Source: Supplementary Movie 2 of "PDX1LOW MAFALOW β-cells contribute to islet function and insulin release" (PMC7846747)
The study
The authors change the proportions of β-cells with low and high levels of the transcription factors PDX1 and MAFA in isolated islets, and test what this does to islet signalling and insulin release.

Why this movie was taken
It is one of a pair of fast calcium recordings; the other shows a control islet (B-NORM, control adenovirus). This one is a "B-MAT" islet: a mouse islet transduced with an adenovirus carrying NEUROG3, PDX1 and MAFA, designed to raise the share of β-cells with high PDX1 and MAFA. It is in 11 mM glucose. Grey signal is a fluorescent calcium indicator, brighter when calcium rises; the dye is probably Fluo8, used for mouse islets in the paper, but it is not named for this movie. Single panel, probably spinning-disk microscopy. The paper gives 20 Hz for fast recordings and 70 frames per second for playback; the file has 1500 frames. No clock or scale bar.

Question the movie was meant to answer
How does calcium in cells across this islet behave over time in 11 mM glucose, and how does activity in different cells relate?

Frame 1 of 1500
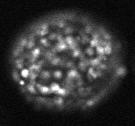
This islet is a ball of electrically coupled endocrine cells, mostly β-cells, with α- and δ-cells concentrated toward the rim in mouse. In β-cells generally, glucose metabolism raises ATP, which closes K-ATP channels; the membrane depolarises, voltage-gated calcium channels open, and the calcium that enters triggers insulin exocytosis. Connexin-36 gap junctions spread depolarisation between neighbours, so calcium usually rises in pulses or waves shared across much of the islet at 11 mM glucose. PDX1 and MAFA support this machinery, but normal islets mix β-cells with high and low levels. Here the virus should shift that mix toward high, and the recording tests whether the cells still fire together.

At this instant the islet's indicator signal is patchy: bright cells and small clusters lie beside dim ones throughout the section, with no uniform islet-wide elevation. That could mean the islet is between pulses, or that only some cells are active. However, a single-wavelength dye also brightens with uneven loading and focal depth, so one frame cannot rank the cells' calcium. The two compact, very bright bodies near one edge may be calcium-overloaded or dying cells, or non-β-cells; whether they fluctuate will help to tell. Coordination can be judged only from changes over time.

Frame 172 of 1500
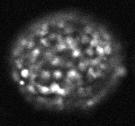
The islet shows no shared calcium pulse over this interval; instead, individual cells drift in different directions. One cell near the islet centre brightens gradually until it stands out from its neighbours, and a dimmer cell nearby rises slightly. Over the same period, a cell just beside the riser and a small group nearer the edge with the two compact bodies fade. Bleaching would dim every cell, so it cannot explain the mixture, although a slight focus shift could contribute.

If the changes are calcium, the riser is probably admitting it through voltage-gated channels faster than pumps clear it, while the faders are recovering. Strong gap-junction coupling usually makes β-cells rise together within a second or so, so this pattern suggests local, weakly linked activity. The interval is probably only several seconds, however, and could fall between pulses.

The two compact bodies stay steadily bright, which fits overloaded or dying cells, but their near-saturated signal could hide fluctuations.

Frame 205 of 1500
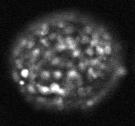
Cells across much of the islet begin to lose signal together, the first change they share. The bright cell near the centre falls by about a sixth and a dimmer cell a few cell widths away by about a fifth, but cells on the side with the compact bodies and in the cluster opposite also fall by about a tenth. The brightest row mostly holds. The central cell is the earlier riser, so it has gone up and come back down, which uneven dye loading or bleaching would not give.

The interval probably lasts only about half a second, so distant cells are slowing their calcium entry at nearly the same time. Probably a shared burst of firing is ending: voltage-gated channels close, and SERCA and plasma-membrane pumps clear what remains. Gap junctions could spread the repolarisation, and the cells may therefore have been sharing a raised level before, even while single cells fluctuated on top of it. Some of the wide dimming could be blurred light from cells above and below the section. The row's steadiness argues against a general loss of illumination.

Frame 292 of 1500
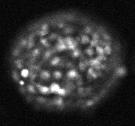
Much of the islet keeps relaxing slowly while a few cells rise on their own schedules. Cells on the side with the compact bodies fade smoothly, the main one by about a sixth, and the opposite upper cluster fades by about a tenth. Against this decline, a cell near the centre, above the row of three rounded cells, climbs by about a quarter, the rightmost rounded cell rises modestly, and a band across the centre brightens mainly at the end. A cell farther toward the rim begins a steady climb. The bright cell bordering the dark central area and the middle rounded cell fade.

The smooth fall probably reflects pumps removing calcium after shared firing eased. The climbing cells are probably still firing, with entry outpacing SERCA and plasma-membrane pumps, or repeated brief spikes blurred by the dye. Opposite changes in close neighbours argue against bleaching, and a focus shift alone fits them less well. So a common decline and private rises coexist: coupling, if it sets the decline, is not strong enough to silence every cell. The two compact bodies remain nearly unchanged.

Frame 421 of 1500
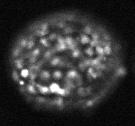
The islet ends this interval by starting a shared calcium rise. Before that, activity is private: the central cell loses its extra signal early and then slowly regains part of it, the band across the centre peaks while that cell is falling and then dims, a cell beyond it toward the rim brightens steadily, and the cells on the side with the compact bodies go on fading.

In the last few frames those fading cells turn and brighten steeply, by about a third from their lowest level, and within about a tenth of a second cells beneath the rightmost rounded cell, on the opposite side and toward the rim also rise. The rightmost rounded cell and the brightest row do not join clearly. Probably a burst of action potentials opened voltage-gated channels in many cells at once, with gap junctions passing the depolarisation. The rise is steepest near the compact bodies and smaller elsewhere, so recruitment is uneven; no travelling wave can be resolved. The section does not shift or sharpen at the onset, which makes a focus change unlikely.

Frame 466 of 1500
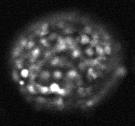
The islet completes the first hump of a shared calcium pulse. The rise begun at the end of the last interval peaks about a quarter of a second in, by when roughly two thirds of the section is clearly above its earlier level, and then most of it falls part of the way back. The bright cell bordering the dark central area, across from the compact bodies, shows this best: it rises by about a quarter, then loses most of the gain. The tissue beneath the rightmost rounded cell and the opposite cluster follow the same course.

The cells on the side with the compact bodies differ: they keep climbing or hold, so their calcium probably outlasts the firing that loaded it, or they go on firing. The leftmost rounded cell fades throughout. A fast rise and partial fall over less than a second, if distinct frames are 20 Hz, fit a short burst in which voltage-gated channels load the cytosol and SERCA and plasma-membrane pumps start to clear it. Shared timing fits gap-junction coupling; unequal size and duration, and one cell moving the other way, show that the coupled cells do not respond alike.

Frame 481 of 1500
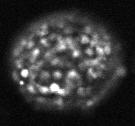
A second shared rise sweeps through the islet before the first has fully decayed. In probably a quarter of a second, about half of the section brightens by more than 5% and almost none of it dims. The upper cluster on the side away from the compact bodies gains most, by nearly a fifth, and the tissue beneath the rightmost rounded cell, that rounded cell and the band beside the cluster rise with it. The cells near the compact bodies, already high, gain little more, while the leftmost and middle rounded cells and the brightest row hold level or dip.

Probably the islet has fired a second burst on top of calcium left from the first, as voltage-gated channels reopen before pumps finish clearing it. So many separated cells rising within a fraction of a second is better explained by gap-junction spread, or another common drive, than by chance. Blurred light from other depths adds to the general rise, but separate bright foci appear on both sides. The non-participants argue against a flicker in illumination and show that coordination is partial.

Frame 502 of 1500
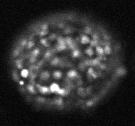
The second shared rise ends and the islet falls back together. The upper cluster away from the compact bodies, the band beside it and the tissue beneath the rightmost rounded cell lose about a tenth of their signal, roughly what they had just gained, and the main cell near the compact bodies loses more, about a sixth. About half of the section dims by more than 5% and almost none brightens. The leftmost and middle rounded cells, the inner cell bordering the dark central area and a cell toward the opposite rim nearly hold.

Probably many cells repolarise at nearly the same time, so their voltage-gated channels close and SERCA and plasma-membrane pumps bring calcium down, within what is probably about a third of a second. A rise and fall this closely shared on both sides of the islet fits gap-junction coupling, although the movie does not report current flow. Bleaching would not follow a rise so directly or spare some cells. The holdouts are either weakly coupled, firing for their own reasons, or not β-cells.

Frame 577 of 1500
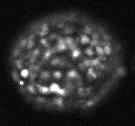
The islet goes on relaxing from its paired pulses while two cells bordering the dark central area become active on their own. On the side with the compact bodies several cells fade smoothly together, the main one by about a quarter, and the opposite cluster and the rightmost rounded cell fade by about a tenth. Over the same time the inner cell beside the faders dips slightly and then climbs by about a third. Across the dark area, the bright cell rises early, sags and is bright again at the end.

In the faders, firing has probably stopped and SERCA and plasma-membrane pumps are clearing calcium, so the shared fall needs no signal passing between them at this moment. In the two border cells voltage-gated channels are probably reopening. Neither recruits its neighbours nor is drawn down by them, so coupling looks partial, or these cells have a stronger drive of their own. The opposite directions in adjacent cells make a focus change a poor explanation. All this takes probably just over a second.

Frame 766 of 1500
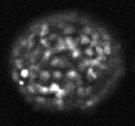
The islet is quiet as a whole, and single cells fire alone. The cell at the end of the brightest row, on its outward side, makes two separate transients: a small one just after the start, decaying over about two seconds, and a much larger one near the end, when it nearly doubles in signal. Its voltage-gated channels probably open in bursts that its neighbours do not join. The dim cell in the dark central area brightens and fades mid-interval, and the inner cell beside that area dips early and recovers. The leftmost rounded cell brightens gradually while the middle one dims.

Meanwhile the main cell on the side with the compact bodies sinks smoothly to its lowest level yet, as pumps probably finish clearing its calcium. With no shared pulse for probably about three seconds, coupling, if present, does not turn these private transients into a common event.

A cell projecting from the rim far from the compact bodies fades to the level of the tissue around it, smoothly and without pulsing. That could be dye loss, movement out of the section or falling calcium, and the movie cannot separate them.

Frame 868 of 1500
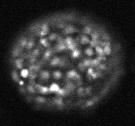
A new shared calcium pulse begins at the end of this interval. Until then activity is local and mostly subsiding: the cell at the outer end of the brightest row falls from its transient back toward its resting signal, the part of the row next to it loses about a tenth, and the tissue just outside fades slightly. Firing there has probably eased and pumps are clearing calcium. The middle rounded cell brightens gradually, and a cell near the opposite cluster climbs steadily without fading.

In the last few frames, cells near the compact bodies, beneath the rightmost rounded cell and in the opposite cluster turn upward almost together, within probably about a tenth of a second. By the end more than half of the section has gained over 5%. The main cell on the side with the compact bodies rises by about a quarter from its lowest level. Probably a burst has recruited many cells through gap junctions after several quiet seconds. The brightest row's outer end does not take part, which argues against refocusing or a change in illumination. No direction of spread can be resolved.

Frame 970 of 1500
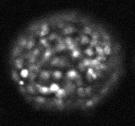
The islet completes another shared pulse, and its cells recover from it at different rates. The main cell on the side with the compact bodies rises by more than half within this interval, peaks before mid-interval and falls most of the way back, in under two seconds if distinct frames are 20 Hz. Cells around it, the central cell and the tissue beneath the rightmost rounded cell rise and fall over the same period, and the opposite cluster does so less strongly. Voltage-gated channels probably opened together in these cells, and SERCA and plasma-membrane pumps then cleared the calcium.

Some cells do not come back down. The rightmost rounded cell brightens by about a fifth and holds, and a cell near the opposite cluster also keeps its gain, perhaps because they go on firing. The inner cell bordering the dark central area stays out of the pulse and brightens only at the end, as its neighbour recovers. The cell at the outer end of the brightest row also rises alone, late. Coordination is therefore real but incomplete: one burst recruits many cells, and others keep their own timing.

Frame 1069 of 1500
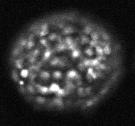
Private activity gives way to another shared pulse right at the end. First, the inner cell bordering the dark central area climbs by about a fifth and holds, while its outer neighbour and the tissue beneath the rightmost rounded cell relax. The inner cell's channels are probably firing often enough for entry to keep pace with SERCA and plasma-membrane pumps. The cell at the outer end of the brightest row peaks in the first third and then fades as pumps probably overtake entry. The bright cell across the dark area stays nearly level.

In the last frames the outer neighbour turns and rises by about a third. The cell beyond it, the central cell, the tissue beneath the rightmost rounded cell and the opposite cluster rise within about a tenth of a second of it. More than half of the section ends over 5% brighter than it began. Probably another burst has spread through gap junctions, about three seconds after the last. The inner cell, already on its plateau, adds nothing visible. Its independence and the row's separate timing again show partial recruitment, and cells moving differently at one time argue against sharper focus.

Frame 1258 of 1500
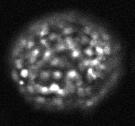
The shared pulse that has just begun becomes a plateau instead of a brief event. The outer cell on the side with the compact bodies keeps brightening for about a second and then stays high, and the tissue beneath it, the cell beyond it and the tissue beneath the rightmost rounded cell also remain raised. On the opposite side, two neighbouring cells climb further, one by about a quarter by mid-interval and the next more gradually. Probably these cells keep firing, so entry through voltage-gated channels balances SERCA and plasma-membrane pumps for what is probably three seconds, where the previous pulse decayed in under two.

Other cells differ. The inner cell bordering the dark central area falls by about a tenth in the first part and stays lower, so it loses signal as its outer neighbour gains. The cell at the outer end of the brightest row flares briefly near the start and then declines with only a small rebound, and the leftmost rounded cell fades. A sustained state shared by separated cells fits electrical coupling, while these exceptions keep their own course.

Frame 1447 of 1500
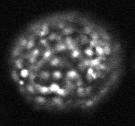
The islet's raised plateau sags and is then restored by another shared rise. The outer cell on the side with the compact bodies loses about a third of its signal by mid-interval, and the tissue beneath it, the cell beyond it and the bright cell across the dark central area dip with it, though less. Past mid-interval these cells, the central cell and cells on the opposite side turn up within about a tenth of a second, and roughly half of the section gains more than 5%. Probably firing paused, SERCA and plasma-membrane pumps lowered calcium, and a new burst then reopened voltage-gated channels in many cells together.

The inner cell bordering the dark area also dips and recovers, but earlier, by probably somewhat over half a second. Its opposition to the outer cell is therefore an offset in timing here, not a strict alternation. The leftmost rounded cell dims late as the middle one strengthens, and one cell on the opposite side brightens early and holds.

The common turn on both sides makes coupling across the islet plausible, perhaps through gap junctions. The inner cell's early course and the rounded cells' mixed changes show that it remains incomplete.

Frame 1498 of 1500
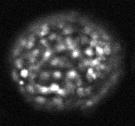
The islet begins to relax again as the recording ends. The outer cell on the side with the compact bodies loses about a sixth of its signal, the central cell, the middle rounded cell and the band on the opposite side fade, and roughly two fifths of the section dims by more than 5%. Firing has probably eased, leaving SERCA and plasma-membrane pumps to clear calcium. The inner cell bordering the dark central area dips and recovers while its outer neighbour falls, so that pair stays out of step, and the cell beyond them holds.

Over probably 25 seconds at 11 mM glucose the islet showed both kinds of behaviour: five abrupt rises shared by many separated cells, two of them close together, and transients or slow drifts in single cells between and during them. Shared rises were near-simultaneous, uneven in size and incomplete, which fits electrical coupling that recruits much of the islet but does not hold every cell in step. The compact bodies did not follow the shared rises, which still fits overloaded or dying cells, though saturation hides small changes in the larger one. The role of raised PDX1 and MAFA cannot be read from one islet, and slower oscillations remain untested.

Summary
Β-cells turn glucose metabolism into ATP, which closes K-ATP channels. The cell depolarises, calcium enters through voltage-gated channels and triggers insulin release, and pumps then clear the calcium. Gap junctions help neighbours depolarise together; connexin-36 is thought mainly to keep fast calcium oscillations in step (PMC9240343). In this islet two patterns overlap: abrupt rises shared by many cells, and transients or drifts in single cells. If distinct frames are 20 Hz, the file covers about 25 seconds.

The islet starts at a raised level and begins a shared decline near frame 190 (about 3 s). Shared rises start near frames 420 and 475 (about 7 and 8 s), 867 (14 s), 1067 (18 s) and 1360 (23 s). The first two decay together and the third is brief. The fourth becomes a plateau that sags before the fifth. Between them, single cells act alone: the cell at the outer end of the brightest row fires near frames 605, 757 and 1000. Channel and pump activity is inferred.

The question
Calcium rises repeatedly across much of the islet, but unevenly. In each shared rise, half to two thirds of the section gains more than 5%, with separate foci on both sides starting within about 0.2 s, while the brightest row and some single cells stay out. The background stays flat, the section does not visibly shift or refocus at the first two rises, and non-participants argue against an illumination change. Correlation between cells, after removing slow trends, averages 0.27, well above chance (about 0). In the control B-NORM movie it is 0.76, with four near-uniform rises about 5.5 s apart. Subtracting the light around each cell lowers these values to 0.07 and 0.34, so blurred light inflates both, but the order remains. This islet is therefore less coordinated than the control, not uncoordinated. One islet per condition cannot show that raised PDX1 and MAFA caused the difference, and the recording is too short for the slow oscillations of about 0.1–0.2 per minute (PMC9240343).

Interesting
First, the main cell on the side with the compact bodies tracks a cell on the far side of the islet (r = 0.80) much better than the inner cell beside it (r = −0.07). This could mean that coupling is patchy, or that the inner cell is not a β-cell or has a stronger drive of its own. Confidence is moderate; I picked the pair by eye, and they may not touch. Dye transfer, paired recording and hormone staining would test it.

Second, the shared rises have irregular gaps, probably 1 to 7.5 seconds, and different endings, either brief decay or plateau, where the control repeats one form. Bursts may start from changing sites or fail to recruit enough cells to reset the islet. Confidence is low with five events. Faster voltage imaging of several islets would help to find where each begins.

Third, the two compact bodies did not follow the shared rises. They may be overloaded or dying cells. The control islet has a similar bright body, so the triple-factor virus need not be the cause, though both islets received adenovirus and saturation could hide fluctuations. Confidence is low. A death dye and lower exposure would distinguish these.

